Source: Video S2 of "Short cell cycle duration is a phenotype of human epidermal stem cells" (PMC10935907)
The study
The authors isolate keratinocytes from surgically discarded adult human skin and follow single cells and their descendants by time-lapse imaging. They build lineage trees, noting each division, the interval between divisions, and whether daughters divide again. Separate experiments use S-phase labelling and single-cell RNA sequencing.

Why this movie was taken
It is a sample from the live imaging of freshly isolated, passage 0 keratinocytes, unsorted and with no drug treatment described. Cells were plated in 96-well plates in 154CF medium at 37 ºC and 5% CO2. Medium was replaced after 24 h, when unattached cells could be lost, then every 2–3 days. It is a single greyscale panel with no fluorescent marker described, taken with a 10X objective on an Incucyte S3. The methods give one image every 20 min; the printed clock runs from 0 to 10 days. Scale bar 400 µm; the label gives a field of 1.75 x 1.29 mm.

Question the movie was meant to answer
How do individual freshly plated keratinocytes and their descendants behave over days in culture, in attachment, division and change in appearance?

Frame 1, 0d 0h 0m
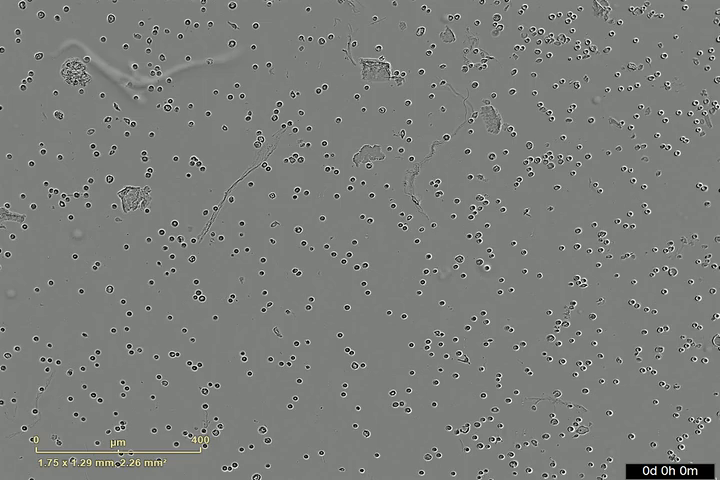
Human epidermis renews itself from basal keratinocytes, which hold the basement membrane through integrins and divide. Their descendants lose that grip, move upward, enlarge, keratinise and finally cornify into dead squames. Enzymatic dissociation breaks this architecture into a mixed suspension, so a passage 0 plating probably includes stem-like cells, committed progenitors and already differentiating cells, with some melanocytes or immune cells. The movie tests which of them can re-adhere, spread and divide, and whether their daughters keep cycling or differentiate, information that a single snapshot cannot give.

At clock zero nearly all cells are still in a suspension-like state. Several hundred lie scattered as compact, phase-bright-rimmed spheres, mostly around 10–15 µm across, and none shows a broad, flattened body. Rounding is expected when cells have lost their matrix contacts and tension-bearing cytoskeleton, so it does not yet separate viable from dying cells. A handful, several of them beside the large cell cluster, are already tapered or angular, so an elongated outline alone will not prove later attachment. A minority are larger or granular, possibly more differentiated or damaged, but label-free contrast cannot settle identity. Touching pairs may simply have settled together, so they are not evidence of division. The angular, textured sheets are probably cornified fragments, and the long strands probably dermal fibres, carried over from the tissue.

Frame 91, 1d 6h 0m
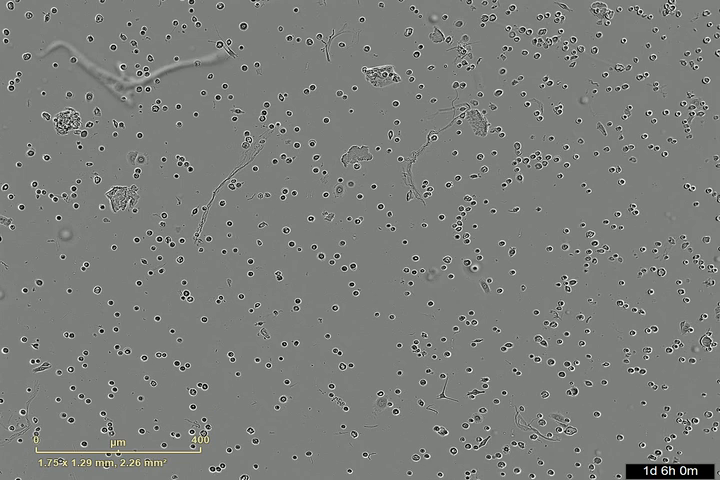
Over the first 30 hours, a minority of cells re-adhere and change shape while most stay round. Scattered cells become teardrop-, spindle- or three-armed, adding to the few tapered ones present at the start, some within about 5 h and more by 15–20 h. New shapes of this kind need matrix contacts and actin-driven protrusion, so these cells are alive and gripping the substrate. Their thin processes are unlike the broad, flat outline of spread keratinocytes, so some are probably melanocytes, Langerhans cells or fibroblasts; label-free contrast cannot decide.

The first keratinocyte-like spreading also begins. Two spheres that have touched since plating, next to the angular cornified sheet near the large cell cluster, flatten side by side between about 15 and 20 h and remain two, so this pair arises by spreading and not by a division here.

Most of the population remains compact spheres. Primary keratinocytes often lag after enzymatic dissociation, probably while they rebuild surface integrins and deposit matrix, but differentiated or dying cells would look the same. The spheres hardly change place through the scheduled 24 h medium change, so they stick to the substrate, although passive sticking would look the same as active adhesion. No colony has formed.

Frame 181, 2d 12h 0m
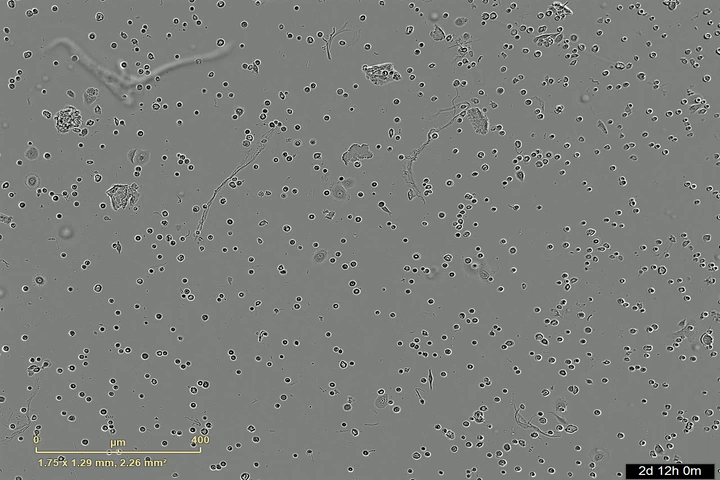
A small subset of cells goes from merely attached to fully spread, and one of them already divides. About ten form broad, thin discs around a central nucleus, asynchronously: one beside the large cell cluster is flat by about 1d 16h, and two near the left edge flatten between roughly 1d 16h and 2d 2h, then hold their size. Spreading after a day or more of lag fits integrin engagement followed by actin-driven lamellipodia, probably once receptors and matrix have built up.

The cell beside the cluster gives the first clear mitosis. It is flat at 2d 8h, a phase-bright ball at 2d 8h 40m and two touching cells at 2d 9h 20m, which then flatten again. Rounding and cleavage within about 80 minutes is normal mitotic timing and shows that a freshly isolated cell can re-enter the cycle within two and a half days. The other discs do not visibly divide, so flatness alone does not separate progenitors from enlarging, committed cells.

Spindle-shaped cells change place and outline between frames, so they crawl, which fits melanocytes or immune cells but does not prove it. Most spheres stay put and round.

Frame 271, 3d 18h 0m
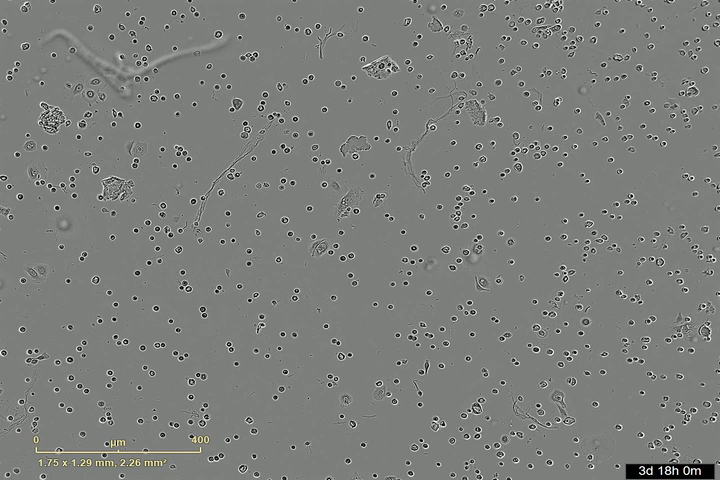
A few spread cells now behave as proliferating founders. Beside the large cell cluster, the two daughters of the first division round up together at 3d 3h 20m, and four cells are present by 3d 4h 40m, a cycle of about 19 h with sisters dividing within roughly 40 minutes of each other. Sisters inherit the same cytoplasm and growth state, which probably explains their matching timing. One of the four is soon lost to view near the strand, and by 3d 18h three flat cells remain beside a spindle-shaped cell that was there before. At the left edge, one broad cell is single at 2d 22h and a touching pair by 3d 0h 40m, and the two stay together.

Other spread cells diverge. The flat pair that formed on the first day stays a pair, and a cell near the lower right edge enlarges to a very thin disc roughly 80 µm across without visibly dividing. Growth without division fits commitment to differentiation, but may only be a long cell cycle. Most spheres remain round, so proliferation is confined to a small minority.

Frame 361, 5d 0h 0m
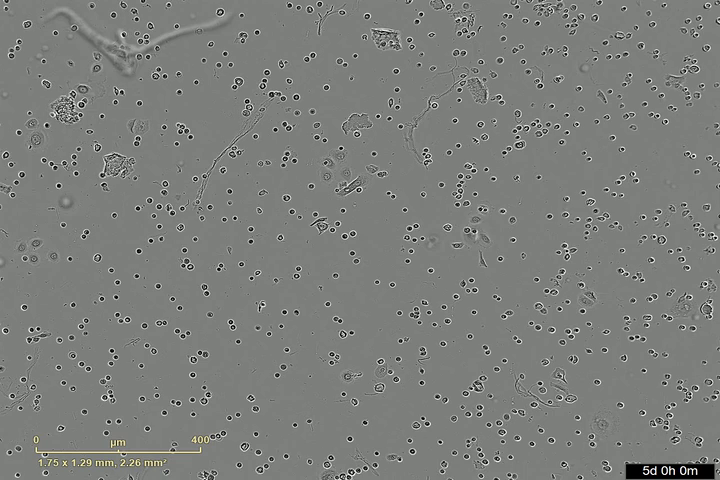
Several founder families now expand, so some spread keratinocytes produce daughters that also cycle. At the left edge both sisters round up at 4d 19h 20m and are four flat cells by 4d 20h 40m, about 44 h after the first division, so even a slow cycle keeps sisters in step. In mid-field, a small flat cell divides at about 3d 19h and its daughters make four by 4d 14h, a cycle of 17–19 h. It lies against a large, granular cell that has enlarged and crawled onto a cornified fragment without dividing.

A slow-starting sphere in the right half shows that roundness at 2–3 days did not exclude recovery. It swells in place to a disc about 25 µm across, splits into two at about 4d 8h before it has spread, and then flattens.

Growth is not universal. The family beside the large cell cluster rounds up one more member at 4d 7h 20m and reaches about five or six cells, then thins to about three clearly visible by 5d 0h, through dispersal, detachment or hiding beneath the strand. The older flat pair and the very thin disc remain undivided, consistent with slow cycling or differentiation. Most spheres remain unspread.

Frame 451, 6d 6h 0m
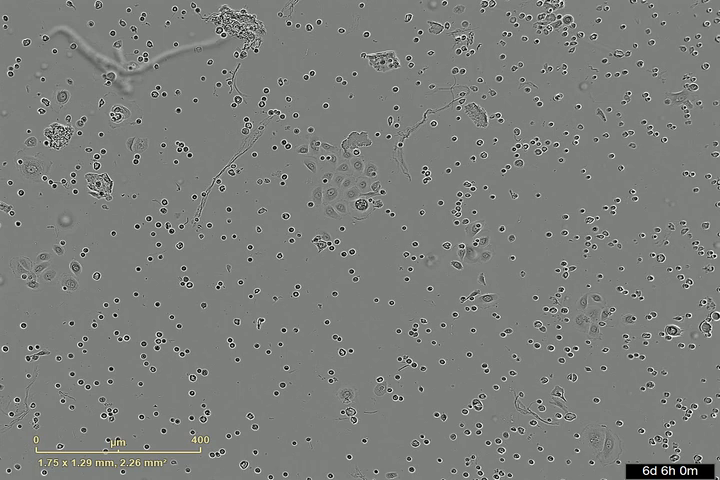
The proliferating founders now separate from the rest, because their descendants keep cycling. The mid-field family goes from four cells to eight by about 5d 10h and roughly 18 by 6d 6h. Since the four date from 4d 14h, this is about 19 h per doubling. A daughter crawls out beyond the colony, rounds up at 5d 20h and divides there, so outlying cells can be emigrants of the clone. The left-edge family waits at four until a sister rounds up at about 5d 17h, then reaches eight to ten by 6d 0h, so its cycle shortens from about 44 h to 21–27 h. Colonies stay loose, possibly because low-calcium medium, if used here, limits cadherin junctions.

Late founders catch up. The right-half pair divides between about 5d 1h and 5d 5h, its sisters a few hours apart, and the family numbers seven or eight by 6d 6h.

Large size does not mean exit from the cycle. The very thin disc near the lower right edge rounds up at 5d 8h 40m, cleaves at 5d 9h 20m and re-spreads as two large cells. By contrast, a broad, granular cell at the far right pulls into a spindle from about 5d 3h and is round by 5d 13h without visible daughters. The older flat pair remains two, a broad cell near the large cluster enlarges without dividing, and most spheres remain unspread.

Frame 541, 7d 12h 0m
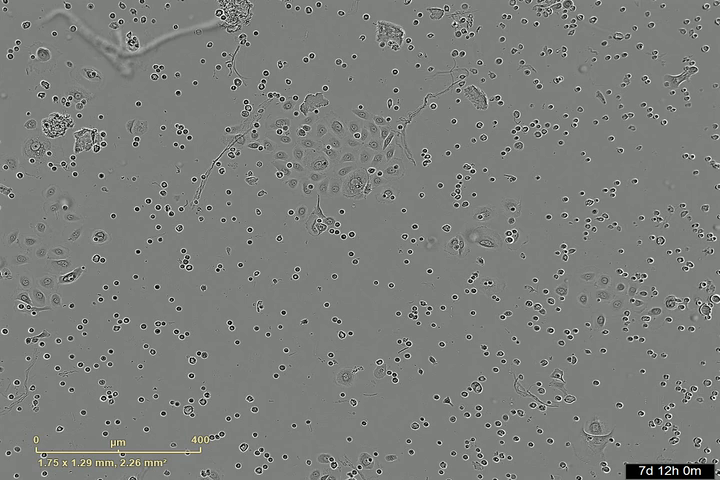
The founder colonies keep expanding, but less synchronously, and their members begin to look unlike one another. The mid-field colony grows from about 18 to roughly 40 cells in 30 h, a doubling time near 25 h against about 19 h before, so some descendants have probably lengthened their cycles or stopped. The left-edge family roughly doubles to about 18 and disperses, and the right-half group goes from seven or eight to about eleven.

Most mid-field cells stay small and evenly nucleated, but two are much larger and granular, with different histories. The largest, about 70 µm across, is the old granular neighbour that has lain beside the family since it began: it was rounded at 6d and now flattens again, so it is probably not a descendant. The second sits inside the colony at nearly normal size at 6d 10h and enlarges over the next day without dividing, so it probably is a family member turning to differentiation, though senescence looks similar.

The far-right cell that had retracted partly re-spreads by about 7d 2h, so such rounding can be reversible. The group right of centre has fewer, broader, scattered cells, consistent with slowing or loss. The older pair stays two, the broad cell by the large cluster turns more granular without dividing, and the two large lower-right daughters separate. Most spheres remain unspread.

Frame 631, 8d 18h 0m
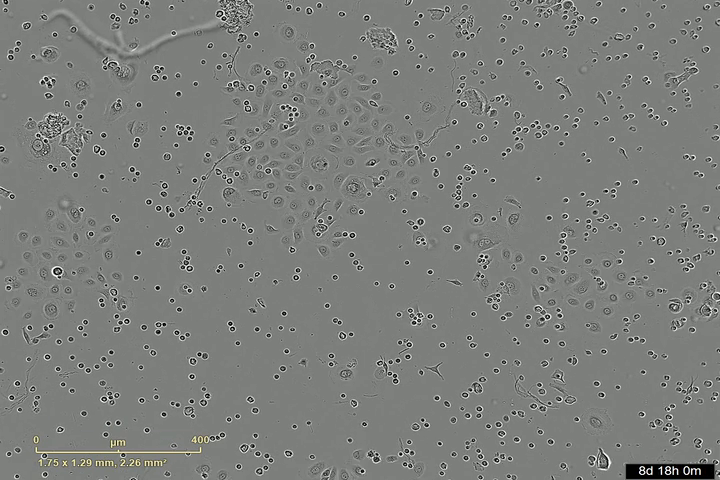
The mid-field colony keeps cycling at an almost unchanged pace, growing from about 40 to roughly 90–100 cells, a little over one doubling in 30 h, so a large share of descendants must still divide. It expands past the fibre and shifts the cornified sheet at its margin by roughly 100 µm, probably by crowding plus crawling, while staying loosely packed. Its two oversized, granular cells each remain single among multiplying neighbours, strengthening the case for slowed or stopped division. That fits differentiation, because human keratinocytes that block mitosis can keep copying DNA and grow large and polyploid as they differentiate (PMC3004957), though senescence looks similar.

The left-edge family grows to about 30. One elongated, phase-bright cell there rounds up by about 7d 16h and is still round at 8d 18h; mitotic rounding in this well took about an hour, so this is a retracted, poorly spread cell and not a dividing one.

The right-half family also about doubles and spreads toward the cells right of centre, so these groups can no longer be counted separately.

The older pair remains two, and the broad cell by the large cluster stays undivided, enlarged and granular. Most spheres remain unspread.

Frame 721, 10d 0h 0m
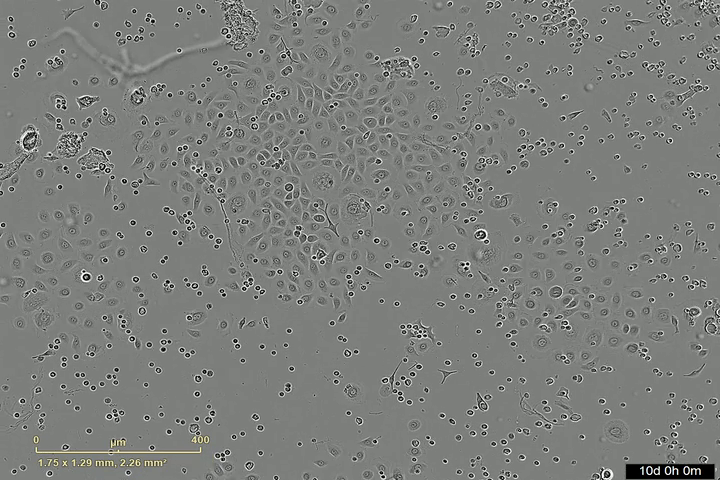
The mid-field colony is still dividing after ten days, rising from about 90–100 to roughly 200–250 cells, a little over one doubling in 30 h. Its centre becomes crowded while migrating cells extend the margin, reaching the older left-hand pair and nearly meeting the right-half family, so recruitment and mixing now blur this clone's count. The long fibre, in place for nine days, swings through about 80° within 40 minutes at about 9d 8h and then turns back and forth for hours. Colony cells may have worked it loose, but so fast a swing could also come from fluid movement. The left-edge and right-half families grow more modestly.

Non-dividing fates also diverge. The two oversized granular cells remain single inside the colony, and more large granular cells appear, consistent with differentiation or senescence. The broad cell by the large cluster stays flat until about 9d 6h, pulls into a spindle by 9d 8h 40m and is round and phase-bright by about 9d 19h, while another broad cell nearby shrinks to a triangle between 9d 7h and 9d 14h. Retraction over hours without visible daughters suggests loss of adhesion, possibly from death or terminal differentiation, but a far-right cell that retracted on day 5 partly re-spread, so it need not be terminal. Most spheres never spread, so a few founders supply most of the growth.

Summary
Basal keratinocytes renew epidermis by dividing while anchored to matrix, and their descendants differentiate as they leave the basal layer. After dissociation, each cell had to rebuild adhesion before it could show its proliferative potential. At 0d nearly all cells were rounded. By 1d 6h a minority had attached, many of them spindle-shaped and possibly not keratinocytes, and by 2d 12h about ten had spread into flat discs. Founders first divided at different times: beside the large cluster at about 2d 9h, at the left edge by 3d 0h 40m, in mid-field at about 3d 19h, and in the right half at about 4d 8h. The mid-field family made four cells by 4d 14h, about 18 by 6d 6h, 40 by 7d 12h and 200–250 by 10d, so its doubling time lengthened from about 19 h to about 25 h, if late recruitment was small. Meanwhile an early flat pair stayed two for the whole movie, some cells became large and granular, and a few broad cells retracted. Most spheres never spread, so a few founders supplied most of the growth.

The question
The movie answers it largely for behaviour. Attachment is clear: most cells stay round, while a few spread over different delays (about 20 h to nearly 5d). Unequal proliferation is also clear: early mitoses are visible as rounding and cleavage, giving cycles of about 17–20 h in three families and about 44 h at the left edge, while other spread cells never divide. Appearance diverges too: dividing cells stay mostly small with a clear nucleus, whereas several non-dividing cells enlarge and turn granular. Size alone is not decisive, because one very thin disc about 80 µm across divided at 5d 9h after days of enlargement. Later lineages are not established, because cells crawl and families mix by 10d. Without markers, the movie cannot identify stem cells, differentiation, senescence or contaminating cell types.

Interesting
1. Two oversized granular cells persist singly inside the mid-field colony (7d 12h to 10d). One is a neighbour that has not divided since 2d; the other enlarges inside the colony from 6d 10h, so one clone may contain both cycling and exiting cells, by differentiation or senescence. I am fairly sure neither divided, but not why. Stain for involucrin, p16 and EdU, and measure DNA content, since differentiating keratinocytes can become polyploid (PMC3004957).

2. Many spheres remain unspread for ten days yet stay put: away from the colonies about 85–90% of those present at 1d 6h sit within about 7 µm of the same place at 5d, and over 70% at 10d. They are held to the substrate, actively or passively, but may be differentiated, quiescent or dead; one sphere swelled and founded a family at 4d 8h. Add a viability dye, stain for integrin β1 and keratin 10, and replate them on laminin-332 or collagen.

3. Early sisters divide almost together: within about 40 minutes beside the cluster (3d 4h) and at the left edge (4d 20h), and within a few hours in mid-field and the right half, although cycle length differs more than twofold between families. Daughters may inherit their timing from the mother, as sister behaviour is also symmetric in mouse intestinal organoids (PMC9708068). I am sure of the timing in these families, but four pairs is a small sample. Track all sister pairs over many wells, and use a FUCCI reporter to find which phase varies.

